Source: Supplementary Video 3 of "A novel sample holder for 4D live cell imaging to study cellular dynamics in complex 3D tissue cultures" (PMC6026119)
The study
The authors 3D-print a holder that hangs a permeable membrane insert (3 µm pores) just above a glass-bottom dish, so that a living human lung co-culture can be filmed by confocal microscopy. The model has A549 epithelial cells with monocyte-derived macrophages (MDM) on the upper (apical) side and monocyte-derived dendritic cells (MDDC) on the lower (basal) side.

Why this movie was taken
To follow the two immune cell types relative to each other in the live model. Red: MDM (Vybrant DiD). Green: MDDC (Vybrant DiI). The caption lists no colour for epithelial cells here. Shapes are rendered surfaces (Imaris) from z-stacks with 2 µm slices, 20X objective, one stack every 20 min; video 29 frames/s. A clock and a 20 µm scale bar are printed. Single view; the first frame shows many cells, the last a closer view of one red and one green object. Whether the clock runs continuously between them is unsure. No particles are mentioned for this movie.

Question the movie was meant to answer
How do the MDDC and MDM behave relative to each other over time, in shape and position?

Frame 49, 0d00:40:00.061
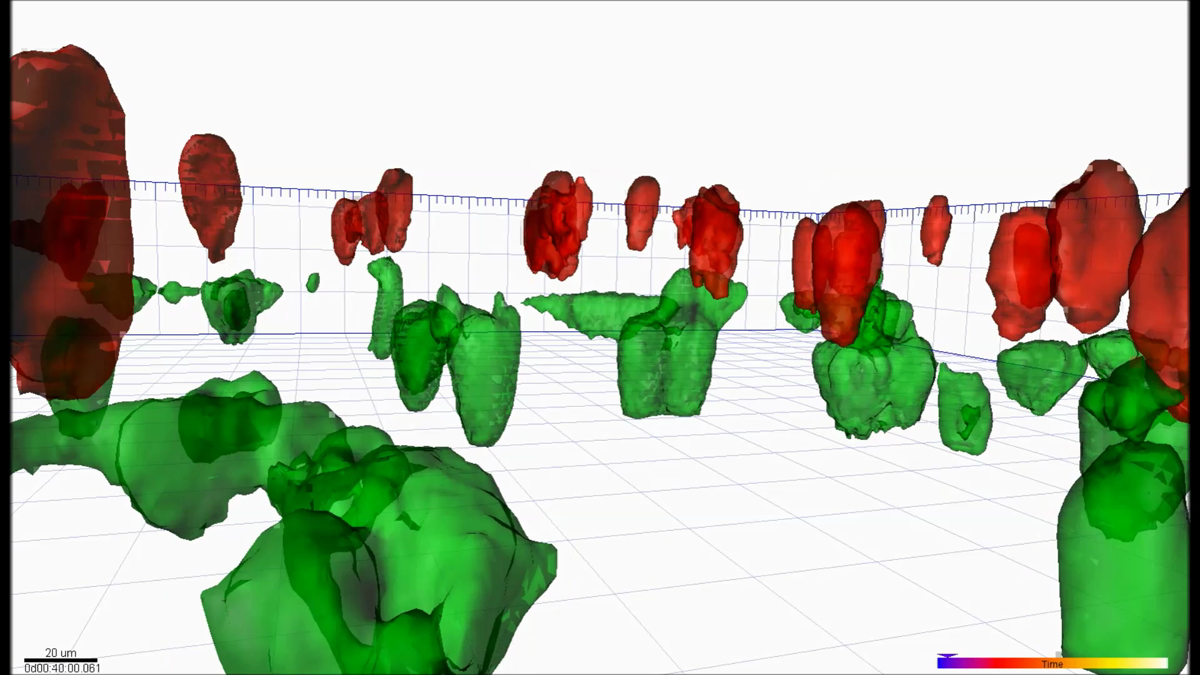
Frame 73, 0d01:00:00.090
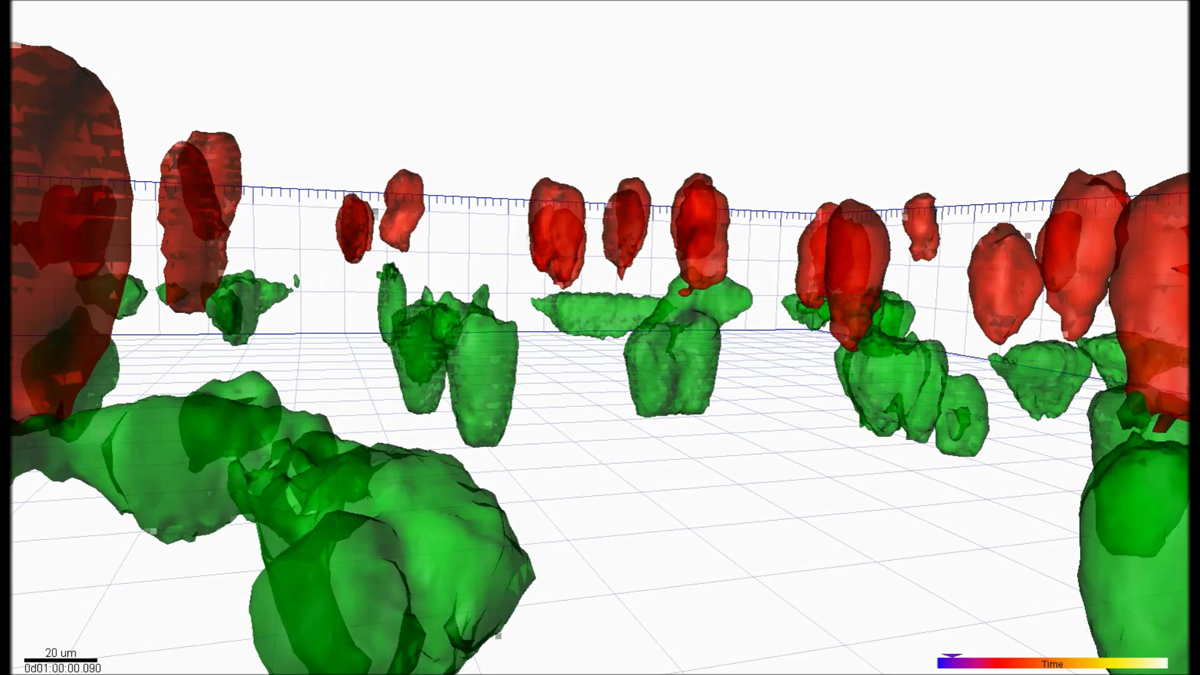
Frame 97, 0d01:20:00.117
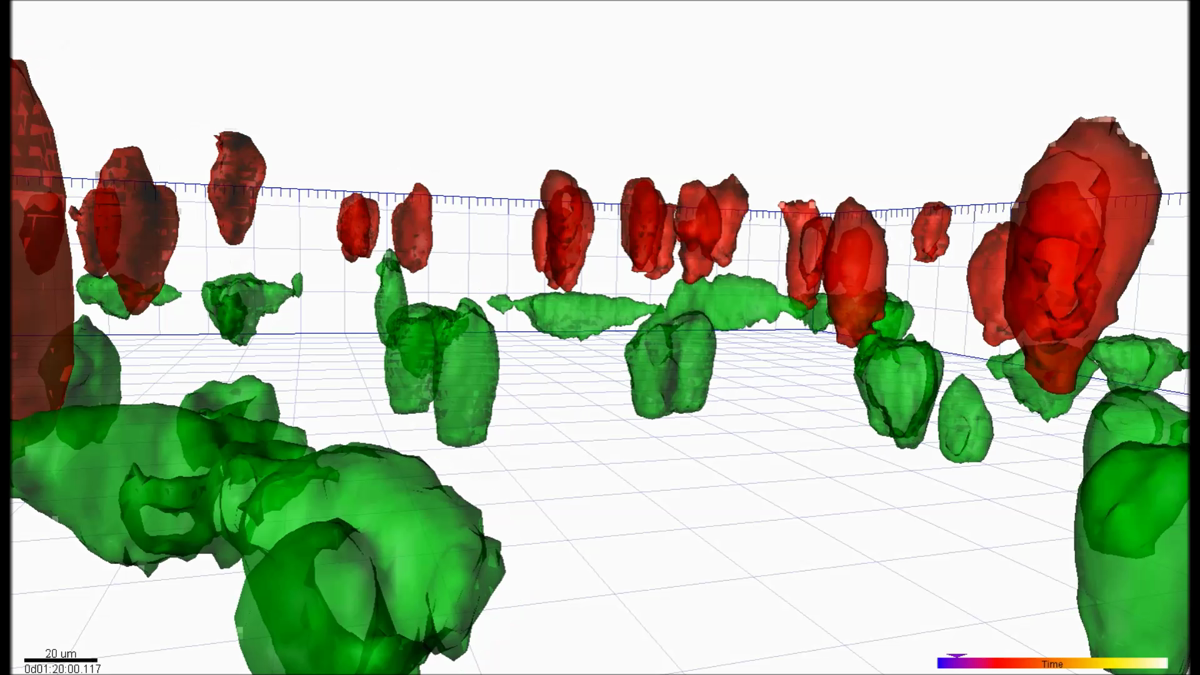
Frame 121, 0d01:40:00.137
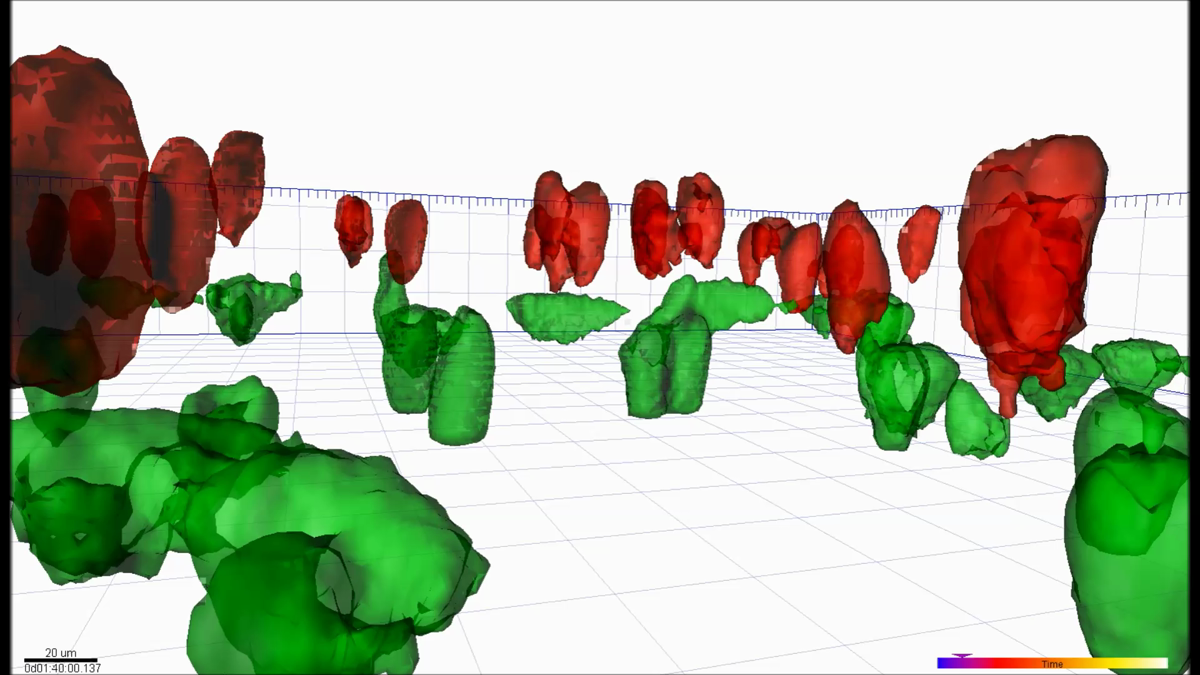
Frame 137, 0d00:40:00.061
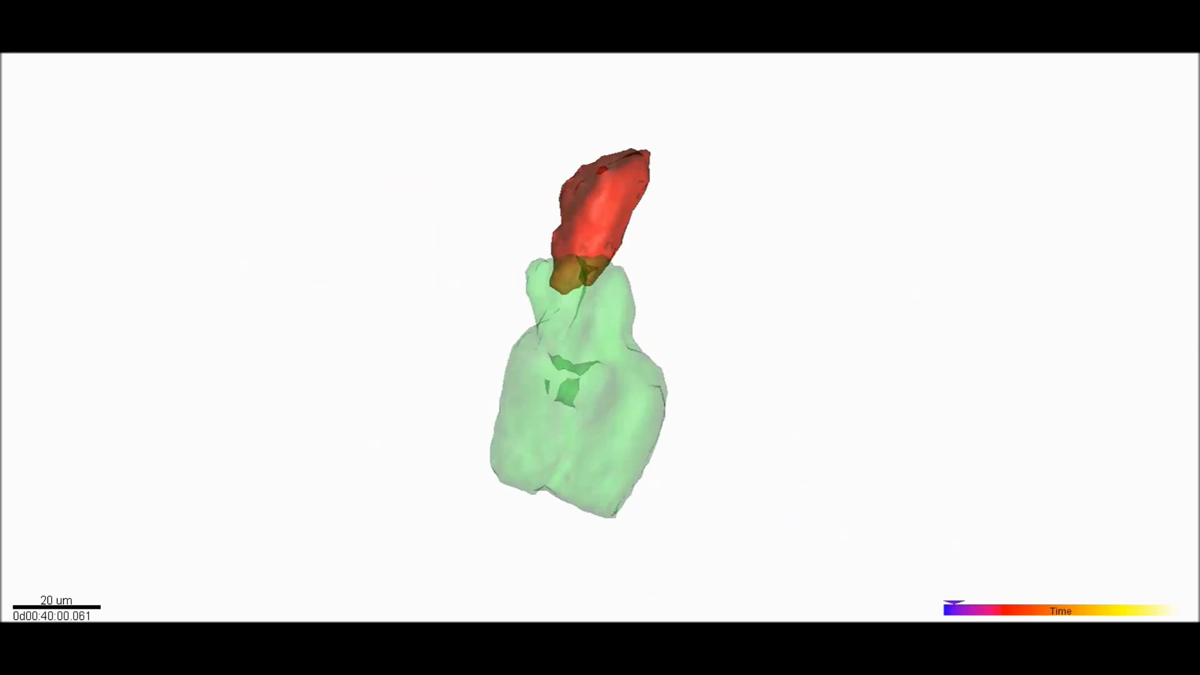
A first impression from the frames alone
Narrow macrophage prongs: possible downward probing through pores. Seen: the middle macrophage ends in two short prongs, each only a few micrometres wide, that stay at the top of the dendritic object as the view turns. At 1 h 40 min another macrophage mass sends a thin stalk to the dendritic tier. Known: dendritic processes have been reported to pass 3 µm pores upward in a similar co-culture. Inference: macrophages may also probe downward, and paired prongs are what entry into two neighbouring pores could look like. The membrane is not drawn and axial blur could create the overlap, so this is a hypothesis.

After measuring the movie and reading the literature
Macrophage prongs are drawn; pore probing unproven
In a rendered lung co-culture one macrophage, at one time point, ends in two short downward teeth lying beside the top of a dendritic-cell shape, but nothing in the movie shows whether they enter the membrane's pores, and blurring or surface drawing could give the same picture.

Stated first: the tests that pore probing needs (membrane position, pore alignment, a fine-pore control) cannot be run on these movies, and the test for artefact (raw stacks with a calibrated blur) cannot either. What follows concerns one macrophage at one time point and one stalk at another.

Macrophages here sit on the epithelium; dendritic cells hang beneath a 3 um-pore membrane. At 40 min the featured macrophage ends in two teeth. The notch is 3.5-6.3 um deep in 10 of 11 measured views and 1.9 um in the other; one tooth is about 2-5 um wide, the other up to 8-10 um. The close-up is one frozen time point, so 'staying' is not duration. From one side most overlapping red is veiled by green, from the other about a tenth: the teeth lie mainly against one face of the dendritic collar. At the other five time points I saw no matching pair (by eye).

The stalk at 1 h 40 occurs at 1 of 6 time points. Its depth is ambiguous because the cell is near the camera. Video 2, the same recording, shows a low-hanging mass without a resolved stalk. There are no independent repeats.

The evidence is not specific. The notch spans few 2 um slices; large particle shapes in Video 4 are vertical spindles, and macrophages there bear spikes on their pore-free upper faces; this macrophage has upper nubs too. Against my reading: its upper notch measured shallower than the lower one in most views, the particle stretch is uncalibrated, and the low mass in Video 2 could be truly low. The green collar, at most 23-30 by 12-17 um, is too thick for one process in a 3 um pore, so it does not locate the membrane; if it lies below the membrane, pore entry becomes more likely.

I infer that ordinary surface irregularity with blur and segmentation is most likely, real processes above the membrane next, and pore entry about 6-7%.

The visible object, teeth included, is already printed in Fig. 2b as contact between the cells, so I score it as in the source paper; the paper does not mention prongs or pore entry. The nearest opened work shows dendritic protrusions rising through pores and processes of both cell types between epithelial cells. What is left as new is the untested idea of macrophages probing pores from above.

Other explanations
(a) Real macrophage pseudopods meeting a dendritic process above the membrane, within the epithelium (about 25%). For: the authors place the contact within the epithelial layer; earlier work on this type of model describes processes of both MDM and MDDC between epithelial cells. Against: one cell, one time point, no actin or membrane label. It partly overlaps with the main explanation. 
(b) Macrophage prongs entering two 3 um pores (about 7%). For: one tooth is about pore-sized, the stalk is thin (its true width depends on unknown distance), pores are 3 um. Against: the other tooth is up to 8-10 um broad; no pair recurs at 5 other time points; no membrane is drawn. The paper's lack of vertical macrophage movement does not exclude processes. Caution: the green collar silhouette is about 23-30 by 12-17 um (includes red teeth, so an upper limit), too thick for one process in a 3 um pore; either processes are fused by blur or the collar lies under the membrane. In the second case the teeth would be at or below the membrane, which would favour (b); the data cannot choose. 
(c) Bleed-through or dye transfer (about 3%). Against: sequential channels; teeth lie mainly beside the green, not in it. Not tested on raw channels.

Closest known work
Nearest opened: PMC5099832 (passages): similar triple co-culture on 3 um inserts, F-actin protrusions of MDDC upward through pores, membrane position marked. Differs: dendritic cell, opposite direction. PMC2770470 (passages): MDM and MDDC form a transepithelial network with processes between epithelial cells. Same: macrophages contribute processes. Differs: not into pores. PMC2039730 (passages): refers to the same network. PMC8225888 and PMC3961264, passages opened: cite the network and dendrites contacting macrophages. PMC7565129: passing mention. PMC9253342: abstract only, podosome protrusion. PMC11110323: opened, no matching passage. Blank 2007: not opened. Left as new: only the untested idea of macrophage processes entering insert pores from above; I found no such report, in a title-and-abstract search of open papers.

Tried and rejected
Reading the stalk's depth from screen height: an informal similar-triangles estimate put the tip lower than usual macrophage bottoms, which would favour a low stalk, but it assumed an ordinary cell height; a shorter, nearer cell fits too, so it was not used. Stability over frames 137-261 as persistence: one frozen time point. Video 2 as a replicate: same recording. Particle height/width as a numerical point-spread function: mixed clusters and colour bar. The automatic 'top notch' of 4.4-5.6 um in frames 225-230 was a side spur on viewing and in other views the top notch was only 0.2-1.9 um, shallower than the lower one; this goes against equal teeth at both ends. Membrane height from the green collar: collar too broad. Not done: a population count of upward versus downward points.

